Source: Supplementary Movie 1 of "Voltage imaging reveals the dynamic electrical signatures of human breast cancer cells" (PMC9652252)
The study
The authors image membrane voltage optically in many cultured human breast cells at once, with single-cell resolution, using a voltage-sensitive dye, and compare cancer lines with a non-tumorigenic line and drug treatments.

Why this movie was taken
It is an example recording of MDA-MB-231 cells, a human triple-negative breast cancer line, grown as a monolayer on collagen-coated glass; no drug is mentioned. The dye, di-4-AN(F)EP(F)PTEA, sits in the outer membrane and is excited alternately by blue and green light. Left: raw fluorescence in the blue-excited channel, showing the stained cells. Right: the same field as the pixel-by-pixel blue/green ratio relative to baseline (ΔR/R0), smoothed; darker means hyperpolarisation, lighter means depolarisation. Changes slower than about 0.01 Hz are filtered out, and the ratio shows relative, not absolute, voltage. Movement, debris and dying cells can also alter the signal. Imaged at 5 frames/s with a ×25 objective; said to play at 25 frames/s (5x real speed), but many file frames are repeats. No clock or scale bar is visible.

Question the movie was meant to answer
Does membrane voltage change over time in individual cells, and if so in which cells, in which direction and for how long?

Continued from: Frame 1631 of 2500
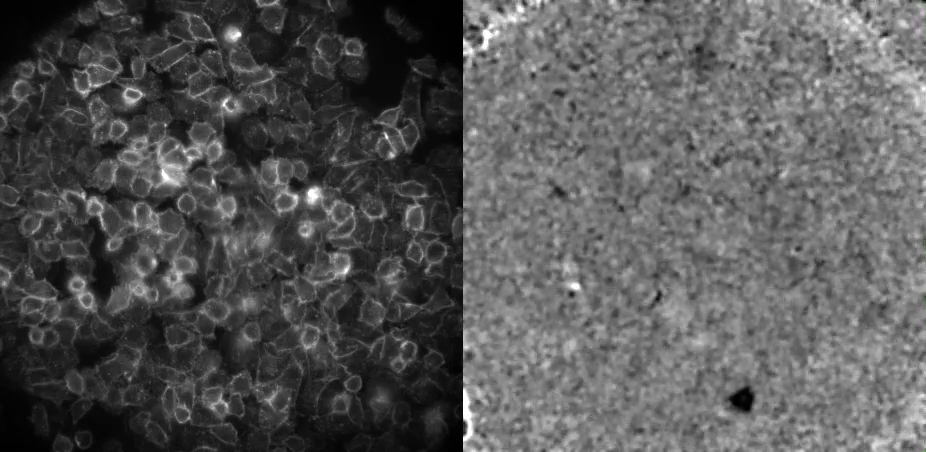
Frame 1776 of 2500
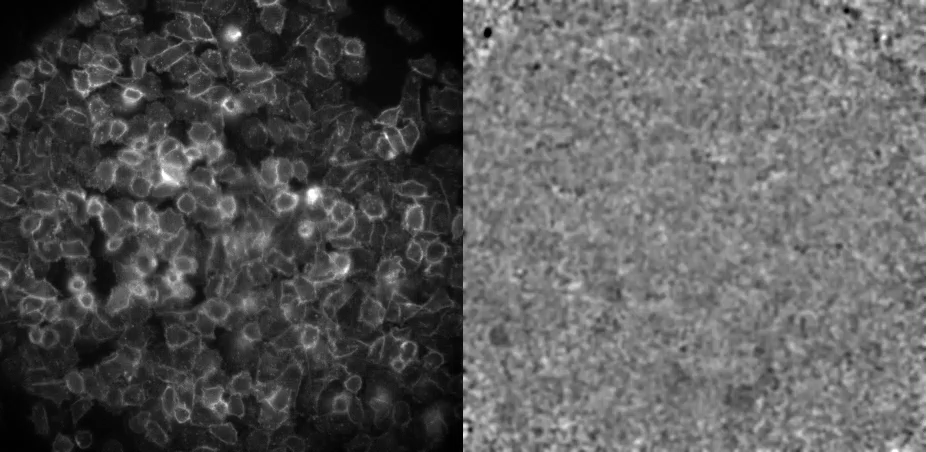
The low-lying triangular MDA-MB-231 cell does not simply recover; its hyperpolarisation partly relaxes, deepens again, then decays. Its filled patch is intense, moderate about 5 s later at the stated speed, intense again after another 5 s, then fluctuates downward and is nearly lost by about 24 s. The dye outline holds still throughout. Potassium conductance is therefore probably waxing and waning, perhaps with calcium oscillations, which would extend the earlier picture of brief blinks to a longer, fluctuating burst.

A cell to its right darkens weakly during the partial relaxation, but fades as the triangular cell deepens, so the two aren't tightly coupled.

Other cells then join while the triangular cell is still negative. One below the small rounded cells left of centre goes strongly negative and recovers within about 10 s. As it fades, the central cell bursts strongly for about 3 s, its first after a gap of more than 40 s, so its bursts are not evenly spaced. The sheet ends mostly quiet, with only faint darkening low at the left and at the triangular cell. The sequence shows no steady path, so independent bursts still fit better than a wave.

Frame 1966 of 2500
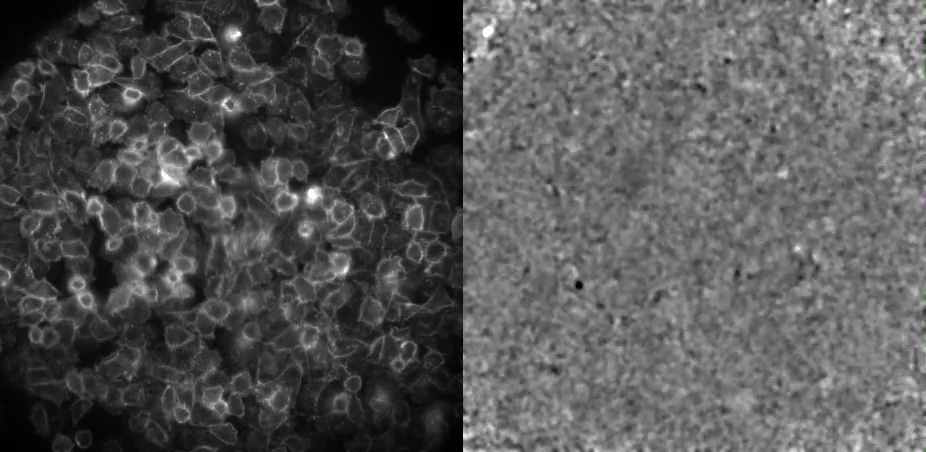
The triangular MDA-MB-231 cell low in the sheet briefly returns to baseline or slightly above, then hyperpolarises again. Its dark patch is strong about 6–8 s in at the stated speed, lasts about 3–4 s and ends within 2 s. The same area then turns light and stays so for the rest of the interval, more than 25 s, fading slowly. Such a long, slowly decaying light phase after a large negative swing is what baseline filtering could produce around ordinary resting voltage. Genuine depolarisation, as potassium channels close against a steady inward leak, remains possible.

As that burst ends, the outlined cell below centre, left of the midline, hyperpolarises, slowly at first and then strongly. It peaks about 5 s after it starts to darken and recovers gradually over the next 6–8 s, while its outline holds still. The handover could be chance, since no intervening cell responds.

Later the central cell gives another burst, moderate in depth and about 3–4 s long, without either of them. A dark shadow crossing the poorly stained upper left edge at that time has no matching cell, so drifting material is likelier. The sheet ends mostly quiet. A compact dark dot among the small rounded cells sharpens late, but it is far smaller than a cell, so a moving fragment or bleb is likelier than voltage.

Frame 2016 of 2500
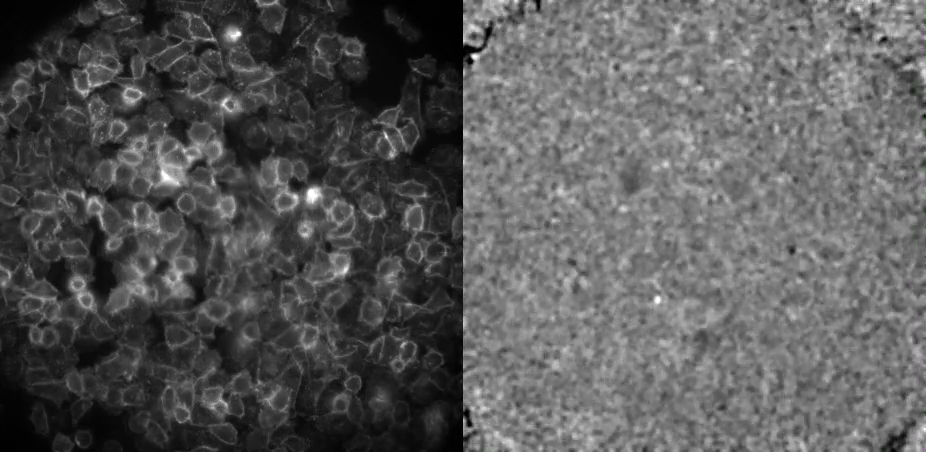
Most MDA-MB-231 cells stay near their electrical baseline for about 10 s at the stated speed. The triangular cell and the outlined cell below centre launch no new strong burst, so any potassium channels behind their earlier swings are probably mostly closed. This lull again fits intermittent activity rather than a steady rhythm.

At the end, a faint dark patch, roughly cell-sized, appears over the crowded bright cluster left of centre, where only a hint was present at the start. Another, weaker one lies low in the sheet, just right of the midline. Either could be the start of a hyperpolarisation, but both are too faint and too new to count as events.

The dark dot among the small rounded cells holds its place for about 5 s, then vanishes as a light dot appears farther right and persists. Both are much smaller than a cell, favouring fragments or blebs over voltage. Around the same time, the poorly stained field edge turns from light to dark, probably through slight movement or refocusing.

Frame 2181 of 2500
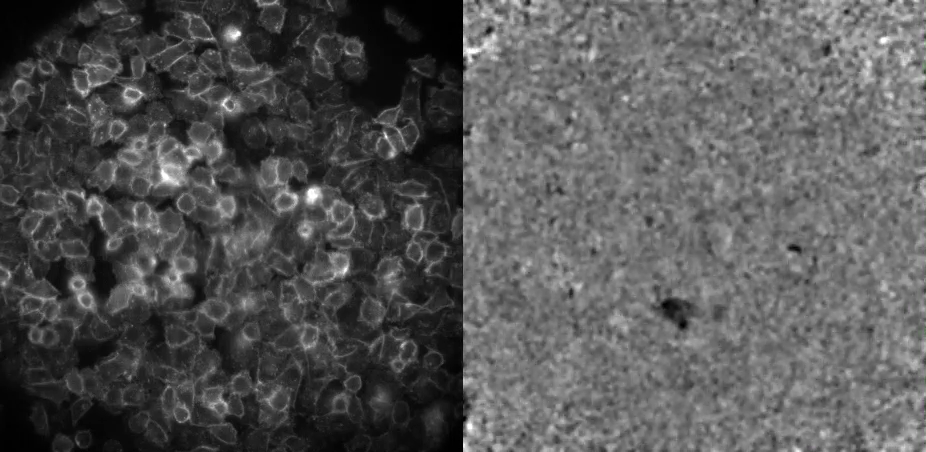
The outlined MDA-MB-231 cell below centre, left of the midline, strongly hyperpolarises again after about half a minute in which most of the sheet stays near baseline. It shows no dark patch about 6 s earlier at the stated speed, then darkens within about 2 s across much of its area while its dye outline holds still. The patch has the shape of its previous bursts, which supports a cell that repeatedly opens potassium channels, with long quiet gaps; the trigger remains unknown. No neighbour clearly joins it, and the central cell, so active before, stays silent.

Shortly before, a dark patch returns over the dim, outlined cell at the lower right margin and lasts about 8 s, fading as the outlined cell darkens. It occupies the same place as two earlier patches there, so this is probably one cell hyperpolarising repeatedly, although weak staining makes its depth unreliable.

The two faint patches that ended the last interval disappear without deepening, so they were not the start of bursts. A small site near the left edge of the lower sheet darkens weakly in one view, perhaps the cell seen there earlier.

The dark dots around the bright rounded cell on the right stay far smaller than a cell, favouring jiggling fragments or blebs over voltage.

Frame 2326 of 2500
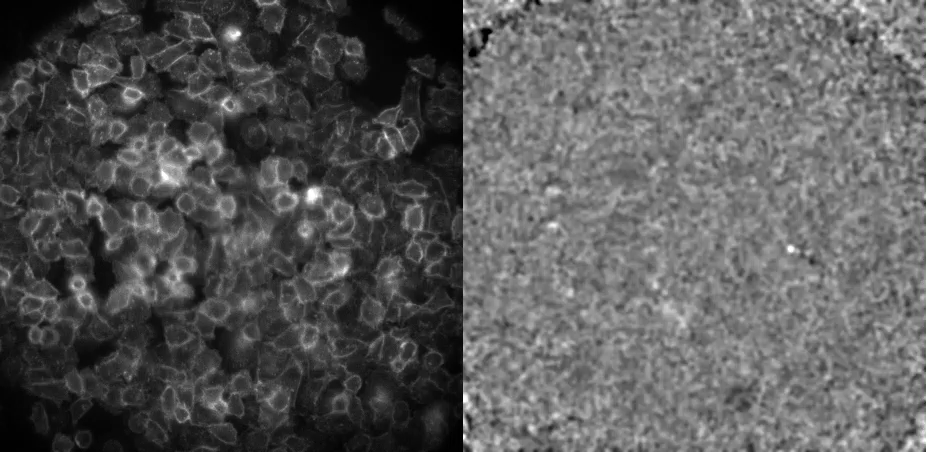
The outlined MDA-MB-231 cell below centre recovers from its hyperpolarisation in two steps: its patch fades markedly within about 3 s at the stated speed, deepens moderately again for about 3 s, then sinks away over the next several seconds. Its potassium conductance therefore probably falls, partly returns and falls again. The site turns faintly light some 10–15 s later and stays so to the end. This could be mild depolarisation, but such a delayed, slow rebound also suits baseline filtering after a large negative swing.

Another cell, below the small rounded ones left of centre, hyperpolarises strongly. Its filled patch deepens over about 3 s and takes about another 6 s to recover, and it has the position and shape of the cell that burst there about 110 s earlier, so it too recurs. The black dot at its upper edge is probably a fragment or bleb.

A faint light patch over the crowded cluster is too fleeting to count. The triangular cell low in the sheet may be darkening again at the end, though weakly. Fine dark cell borders give way to light ones as the field edge flips to dark, indicating movement or refocusing, not shared voltage change.

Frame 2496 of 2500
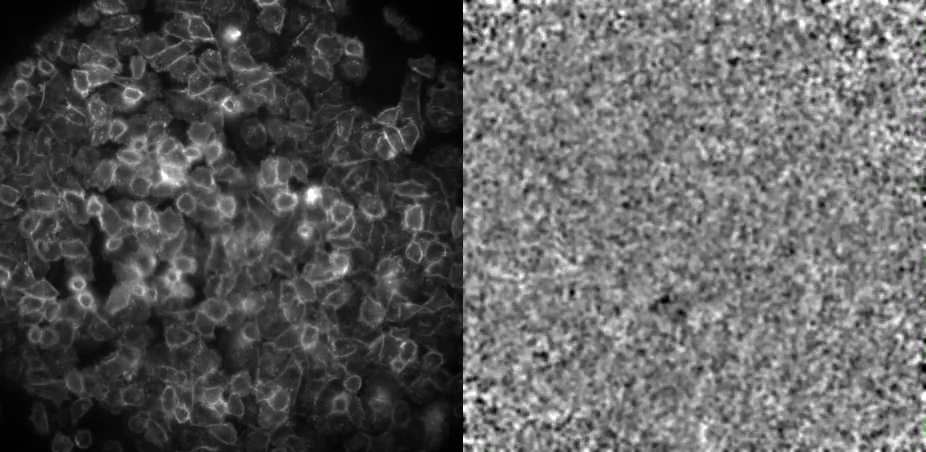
The outlined MDA-MB-231 cell below centre becomes more clearly light, then reverses. Its light patch strengthens steadily for about 30 s at the stated speed while the dye outline holds still. Then, within about 3 s at the very end, it collapses and a small dark patch replaces it, probably the start of another hyperpolarisation as potassium channels reopen. The light phase grows rather than decays, so simple rebound, favoured earlier, fits less well. Slow depolarisation is possible, but baseline removal can also lift the signal progressively ahead of a large negative swing, so only the abrupt final fall is secure.

The outlined cell near the upper edge that hyperpolarised once before does so again, strongly for a second or two, and recovers within about 4 s. The dim cell at the lower right margin darkens again for about 5 s. The triangular cell stays only weakly dark for a while, and its suspected burst never develops. Grain coarsens across the sheet, as it did at the very start of the recording, so weak events may be missed.

Overall, a minority of cells fluctuate, most convincingly by hyperpolarising for seconds to tens of seconds. Several repeat, with occasional overlap but no visible wave, favouring largely independent bursts.

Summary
MDA-MB-231 membrane voltage reflects ion gradients and a changing balance of channel currents. Over about 500 s at the stated speed (0.2 s per file frame), most cells in the sheet stayed near baseline while a minority repeatedly went transiently negative. A central cell hyperpolarised first, at about 19–23 s, and gave about 14 clear bursts of roughly 1–5 s, 12–54 s apart, the last near 383 s. An outlined cell below centre gave five longer bursts of about 10 s or more, starting near 77, 244, 281, 367 and 433 s, and was darkening again at about 499 s. A low-lying triangular cell burst near 125 and 218 s, turned light at about 300–312 s, then stayed dark with large fluctuations from about 317 to 349 s and burst again near 363 s. Other cells burst once or a few times. Two apparent neighbours darkened together at about 220–223 s. Potassium channels opening and closing is the likeliest cause, but this movie does not identify channels or triggers. Sheet-wide light or dark rims were movement or refocusing.

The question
Yes for a minority of cells, with limits. Voltage very probably changes over time, mainly by hyperpolarising, in events from 1–2 s to about 30 s. The central cell (first at frames 96–116, then repeatedly to 1906–1921), the outlined cell (386–446, 1221–1271, 1406–1466, 1831–1881, 2166–2216) and the triangular cell (616–641, 1071–1106, 1586–1746, 1806–1821) show this best: filled patches changed while dye outlines stayed still. Depolarisation is less certain. The triangular cell's light phase at frames 1501–1561 began and ended within seconds, too abruptly for slow baseline filtering, but slower light phases may come from it. The movie gives neither absolute voltage nor true depth, because strong events saturate the display, and weak or very brief events may be missed. No wave was visible: two patches that glided across cell borders behaved like drifting material, unlike the study's other movie, where cell-shaped patches switch on in turn.

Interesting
1. Two adjacent cells apparently hyperpolarised together at frames 1101–1116, falling and recovering in step. Gap junctions, a shared signal or chance could explain this, or it may be one two-lobed cell. In other work the parental line transfers little dye between neighbours (PMC7991056). Confidence is moderate for the shared time course and low for its cause. Test outlines with a nuclear or cytoplasmic label, compare co-activity of neighbours with shuffled traces, and block gap junctions or ATP receptors.

2. Cells seem to keep their own burst style: the central cell blinks for seconds at irregular intervals and then falls silent for about the last 115 s, while the outlined cell holds for about 10 s or more and the triangular cell once waxed and waned for about 30 s. I am confident of the differences but unsure of the cause; calcium dynamics or channel complement may differ. This line expresses a calcium-activated potassium channel (PMC5522074). Image calcium and voltage together, block these channels, and confirm by patch clamp, which would also show whether the light phases are real depolarisation.

3. Membrane outlines, crisp at frame 1, lose about a fifth of their sharpness by frame 2496, while overall dye brightness does not fall. Cells may be internalising dye or suffering light stress; focus drift is an alternative, and net bleaching is not evident. The coarser ratio grain at the end also occurs at the start, so it is probably filter-related. Confidence is low. Test with z-stacks, endocytosis inhibition, a viability dye and lower light doses, checking whether burst rate changes.

